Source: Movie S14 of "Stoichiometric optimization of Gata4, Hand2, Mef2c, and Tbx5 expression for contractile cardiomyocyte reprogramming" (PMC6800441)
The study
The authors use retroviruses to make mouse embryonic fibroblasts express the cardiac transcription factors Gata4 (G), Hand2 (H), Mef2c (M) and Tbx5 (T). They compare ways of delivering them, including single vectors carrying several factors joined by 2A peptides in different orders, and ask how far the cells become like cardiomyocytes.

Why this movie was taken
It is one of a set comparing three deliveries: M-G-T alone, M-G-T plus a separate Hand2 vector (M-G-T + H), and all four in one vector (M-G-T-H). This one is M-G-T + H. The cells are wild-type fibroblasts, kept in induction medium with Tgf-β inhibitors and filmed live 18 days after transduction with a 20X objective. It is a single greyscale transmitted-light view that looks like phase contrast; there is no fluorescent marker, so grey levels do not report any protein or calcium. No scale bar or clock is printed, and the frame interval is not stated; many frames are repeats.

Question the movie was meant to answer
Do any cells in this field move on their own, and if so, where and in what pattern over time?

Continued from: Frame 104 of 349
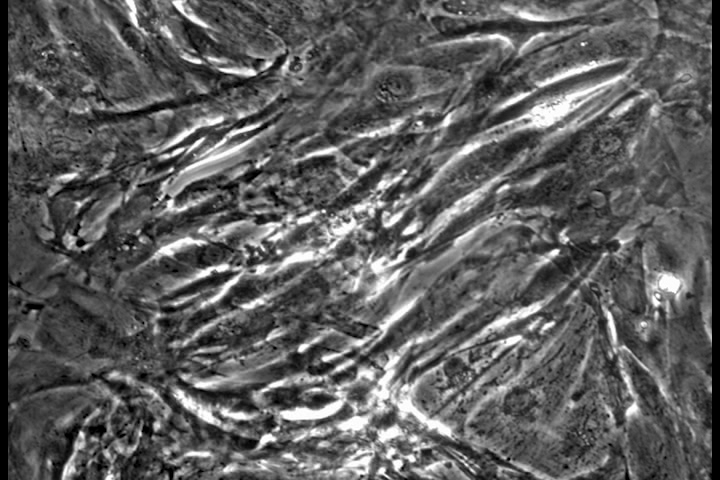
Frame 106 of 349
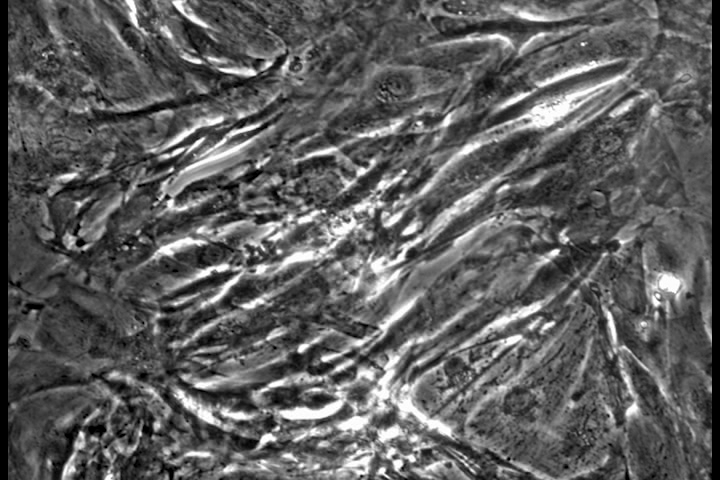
Several rhythms coincide again, giving the widest movement of the movie. In the image that arrives at frame 106 the cell above the granular clump contracts, the left-end spindle cells are at their seventh shortening, and the cells at the corner margin reach their strongest pull, about 1.8 pixels. The far end of the elongated cell beside the fan-shaped cell starts a new slide as the near part lets go, and the strip along the edge of the fan-shaped cell is carried along.

The marginal cells are strong this time after a weak response one cycle earlier, continuing their alternation. The nearer corner cell is meanwhile relaxing, so the two are contracting in sequence, not being dragged as one piece.

The mid-bundle cells have scarcely started to shorten, and the rounded cell is still. Because some groups contract while others release, the breadth of movement is better read as chance overlap of independent beaters than as one excitation crossing the sheet.

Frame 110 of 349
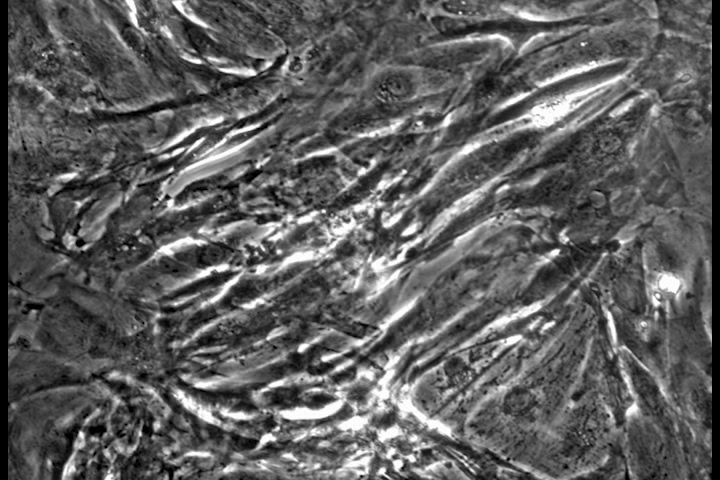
The middle of the bundle and the elongated cell contract while the upper bundle relaxes. By frame 110 the mid-bundle cells have drawn their ends together by about 1.7 pixels, and the far end of the elongated cell beside the fan-shaped cell has slid as far as in any earlier pull, carrying the near part backward past its resting place. The cell above the granular clump and the left-end spindle cells are letting go. The corner margin is still shortened but has begun to recoil.

The elongated cell's far end has now moved at about frames 11, 29, 52, 80 and 110, so its intervals have lengthened from about 18 to 30 frames while its near neighbour has kept to about 15. Slowing of one cell and not the next argues against a common pacemaker or a change of the whole culture. In immature cardiomyocytes, a slower leak of calcium or weaker pacemaker current could lengthen the pause, but five pulls are too few to call this a trend.

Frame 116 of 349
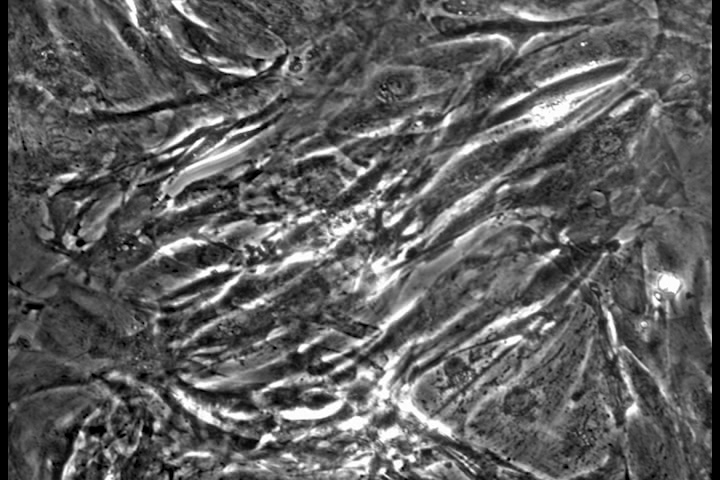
One last round of relaxation and a new contraction close this stretch. At frame 112 the cell above the granular clump is at rest, the corner cells have recoiled, and the mid-bundle cells are returning. At frame 116 the cell above the clump is shortening again, about 10 frames after its previous pull, while the mid-bundle cells are slack and the far end of the elongated cell is almost back.

After many contractions the cells lie no further from where they began than they do between any two moments of the beat. Crawling or slow tension would have built up a net shift, so repeated shortening and relaxation is the better reading. Sarcomeres and calcium remain unseen, and the contraction mechanism is inferred from local shortening, recoil and repetition.

What these reprogrammed cells lack is a common beat. They contract singly or in small groups, as would be expected if most are poorly coupled or separated by cells that do not conduct.

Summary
By day 18, fibroblasts given Mef2c, Gata4 and Tbx5, with Hand2 on a second vector, form a confluent sheet with an aligned spindle bundle beside broad cells with straight fibres. Many of these cells beat. At several sites the ends of a cell or small group draw together by roughly two to four per cent, then recoil to the same place, again and again.

The groups keep different rhythms. The broad cell above the granular clump pulls about every 11 frames, the bundle's left end about every 15, and its middle about every 17. In the elongated band beside the fan-shaped cell, the near part pulls about every 15 frames and the far part at intervals lengthening from about 18 to 30. A narrow cell beyond it shifts about every 20. At the corner of the field contraction starts on the side nearer the bundle about every 22 frames and reaches the margin one or two images later, alternately strongly and weakly.

The rounded cell, the body of the fan-shaped cell, the spindle cells just below the clump and many broad cells hardly move. Net displacement is negligible, which argues against crawling. The file holds only 39 distinct images, a new one every two to four frames. Frames 117–349 replay frames 1–116 twice, so they are not further beats.

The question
Yes. Cells in this field move on their own, at many separate sites, and about 16% of the view moves clearly. The pattern is repeated local shortening and recoil, without one field-wide beat: neighbours pull while others release, so neither a knock nor stage drift explains it. Some of the moving area is passive drag. The rates hold only in movie frames, because the true frame interval is not stated, and a beat briefer than one image could be missed. Calcium, voltage and sarcomeres are not visible, so cardiac contraction is an inference, though a strong one. In the one M-G-T field I checked at the same magnification, movement was confined mainly to one patch, about 8% of the view, but one field of each cannot compare the deliveries.

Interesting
First, beating neighbours are out of step, even inside one bundle. They may lack working gap junctions, be separated by unconverted cells, or be different kinds of cardiomyocyte: atrial, ventricular and pacemaker types are reported to arise side by side in such cultures (PMC8234528). That the rhythms differ is fairly sure; the cause is a guess. Calcium imaging with connexin-43 and subtype staining of the same field would separate these.

Second, the corner cells contract in a fixed order, and the margin answers strongly, weakly, strongly, weakly, strongly over five passages. This could be conduction with incomplete recovery, or mechanical triggering by the neighbour's pull. Confidence in the order is good and in the alternation moderate, because five passages are few. Voltage or calcium imaging at a higher frame rate, before and after a gap-junction blocker, would test it; blocking myosin while recording calcium would show whether the pull is needed.

Third, beating cells lie beside still ones. In earlier work, separate vectors left many cells without all the factors, and adding Hand2 to cells expressing the other three gave about eight times more beating cells (PMC6482135). Perhaps the still cells lack Hand2 or a workable ratio, or pull without visibly shortening. Confidence is low. Staining this field for all four factors and α-actinin, with traction force microscopy, would tell.

